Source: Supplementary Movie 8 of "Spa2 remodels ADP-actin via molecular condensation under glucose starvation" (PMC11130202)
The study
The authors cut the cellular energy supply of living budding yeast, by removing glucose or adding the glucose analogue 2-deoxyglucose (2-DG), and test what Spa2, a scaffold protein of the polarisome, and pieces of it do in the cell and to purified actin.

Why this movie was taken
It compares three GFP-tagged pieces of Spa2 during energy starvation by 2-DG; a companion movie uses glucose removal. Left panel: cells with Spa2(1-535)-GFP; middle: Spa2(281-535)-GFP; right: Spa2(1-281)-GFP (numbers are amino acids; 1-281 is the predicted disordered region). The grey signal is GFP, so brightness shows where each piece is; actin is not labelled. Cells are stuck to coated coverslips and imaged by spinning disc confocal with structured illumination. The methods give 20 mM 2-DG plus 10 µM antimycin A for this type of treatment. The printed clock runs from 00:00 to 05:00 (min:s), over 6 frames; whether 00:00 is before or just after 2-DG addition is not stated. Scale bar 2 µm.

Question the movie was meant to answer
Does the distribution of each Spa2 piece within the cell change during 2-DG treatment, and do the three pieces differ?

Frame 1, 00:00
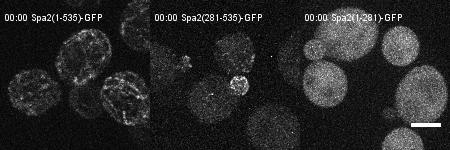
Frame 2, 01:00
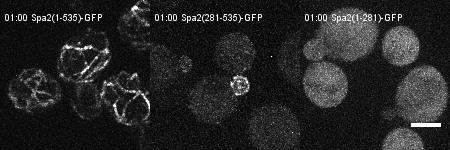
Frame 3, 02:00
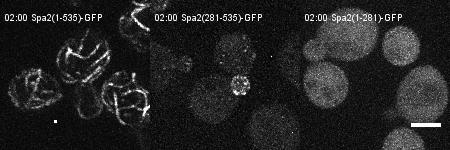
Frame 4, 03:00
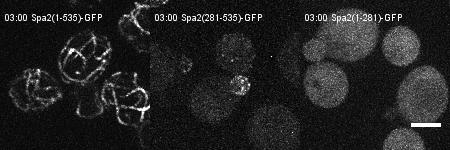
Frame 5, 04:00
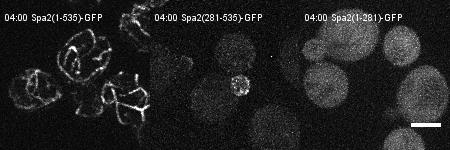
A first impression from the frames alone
Existing Spa2(1-535) collapses from fine strands and cortical spots into a few thick bundles within one frame, in four cells at once. Seen: at 00:00 the signal is beaded and distributed; at 01:00 all four larger cells hold bright continuous bundles with dark space between them. The earlier notes measured lower signal between strands with no drop in cell totals. Inference: pre-existing protein moves onto bundles, in a switch-like change that neither Spa2(281-535) nor Spa2(1-281) shows. Loading onto existing cables, cable coalescence by crosslinking, and self-assembly of the fragment all remain possible. The near-synchrony points to a shared trigger such as energy loss.

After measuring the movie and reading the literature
Starved yeast: Spa2 fragment gathers into bright cables
When yeast cells lose their energy supply, a fragment of the protein Spa2 gathers from faint strands and specks onto bright cables, mostly within the first minute and then more slowly (6 of 6 cells measured in two movies); the source paper reports the same effect at 5 minutes.

Two limits come first. No untreated time-lapse exists in this set, so energy loss as the trigger is untested here; and actin is unlabelled in this movie, so mechanism rests on the paper's other data.

Spa2 normally sits at the growing bud tip, where it helps organise actin. In Supplementary Movie 8 its fragment Spa2(1-535) starts spread over faint strands and specks and by 01:00 lies on bright lines with darker space between, by eye in 4 of 4 larger cells. In 3 of 3 whole cells the share of signal on ridges goes from 0.06-0.25 to 0.42-0.54 in one minute; dim pixels fall to 0.66-0.76 and bright ones rise to 1.27-1.67. The corner cell's timing depends on the mask. Shorter pieces in the same file form essentially no ridges. Glucose removal gives the same result in 3 of 3 cells (Movie 7).

Three parts of the claim are weaker. Thickening was not detected: ridge profiles became sharper, not broader. 'Few' is an impression, since the count of detected pieces did not fall. And it is not one switch: the first minute gives 59-66% of the contrast rise in Movie 8, after which bundles keep changing and become more persistent, correlation climbing to 0.55-0.79. Near-synchrony follows from dosing all cells together and sampling each minute. Steady cell sums fit redistribution, but the movie is probably a projection. Moving cables coming to rest may add sharpness.

The best explanation is the authors': the fragment accumulates on actin cables and helps crosslink them. In the paper it coincides with phalloidin, does not respond to glucose removal in hxk2-delta and is diffuse in an actin mutant (Fig. 6d). Some of my measurements pull the other way: full-length Spa2 and actin overlap more in 3 of 3 cells of Movie 5, but in Movie 4 one of three falls; and some actin cables in truncation cells sharpen too, later and partly transiently. Loading, coalescence and new polymer are not separated.

The paper states and plots the result at 5 minutes (Fig. 2b,c). Only the minute-scale course is unplotted in the parts read. One caution, a reading and not a finding: its 'total intensity' is mean times traced length, so faint strands becoming traceable could raise it without new polymer. The observation is real, repeated and already reported.

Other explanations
1) Motion smear: moving cables blur in a z-stack and sharpen once they freeze. FOR: correlation between frames rises, 0.13 um blur matches contrast, and ridge profiles become sharper, not broader. AGAINST: fixed cells also show stronger cables after 2-DG, and dim signal keeps falling for minutes. About 12% as main cause; likely a contributor. 2) Self-assembly without actin: AGAINST phalloidin overlap, diffuse in act1-125; about 3%. 3) New actin polymer as sole source: the paper proposes it jointly with crosslinking; not tested by this movie; about 8%. 4) Focus, drift, light or handling: AGAINST M7 repeat 3 of 3, drift at most 1 px in M8, flat shorter pieces, hxk2-delta negative; but no mock time-lapse; about 5%. 5) One-step switch: not supported, change continues after the first minute. Near-synchrony says little, since all cells get the drug together and are sampled each minute.

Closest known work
Nearest: PMC11130202 (source, opened): same fragments, treatment and conclusion at 5 min; only the minute-scale course is left. PMC5349148 (opened, passages): actin cables persist in living glucose-starved yeast and can be lost on fixation, a caution for fixed-cell evidence; in the passages read, no Spa2. It cites Xu & Bretscher 2014, title 'Rapid glucose depletion immobilizes active myosin V on stabilized actin cables' (title only, not opened). PMC6838200 (opened, passages): Spa2-dependent Aip5 condensates and cable changes during energy depletion, mainly at 1 h; different protein and time scale. PMC8824340 (abstract only): Spa2 N-terminal domain in mating polarity.

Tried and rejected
Two M7 masks were misplaced, corrected in a check. Automatic corner-cell mask clipped by the label. A check output was cut off for M9, remeasured in a check. Ridge test added: supports redistribution, does not support broader or fewer tracks; its fixed threshold misses faint strands. Overlap extended to more cells: consistent in M5, mixed in M4. Drift, saturation, repeated frames and bleaching rejected as causes; smear not fully rejected. 'Fraction in first minute' ignored for flat controls. Five searches found no other report of this fragment in starvation. A mock-treated time-lapse test could not be run.

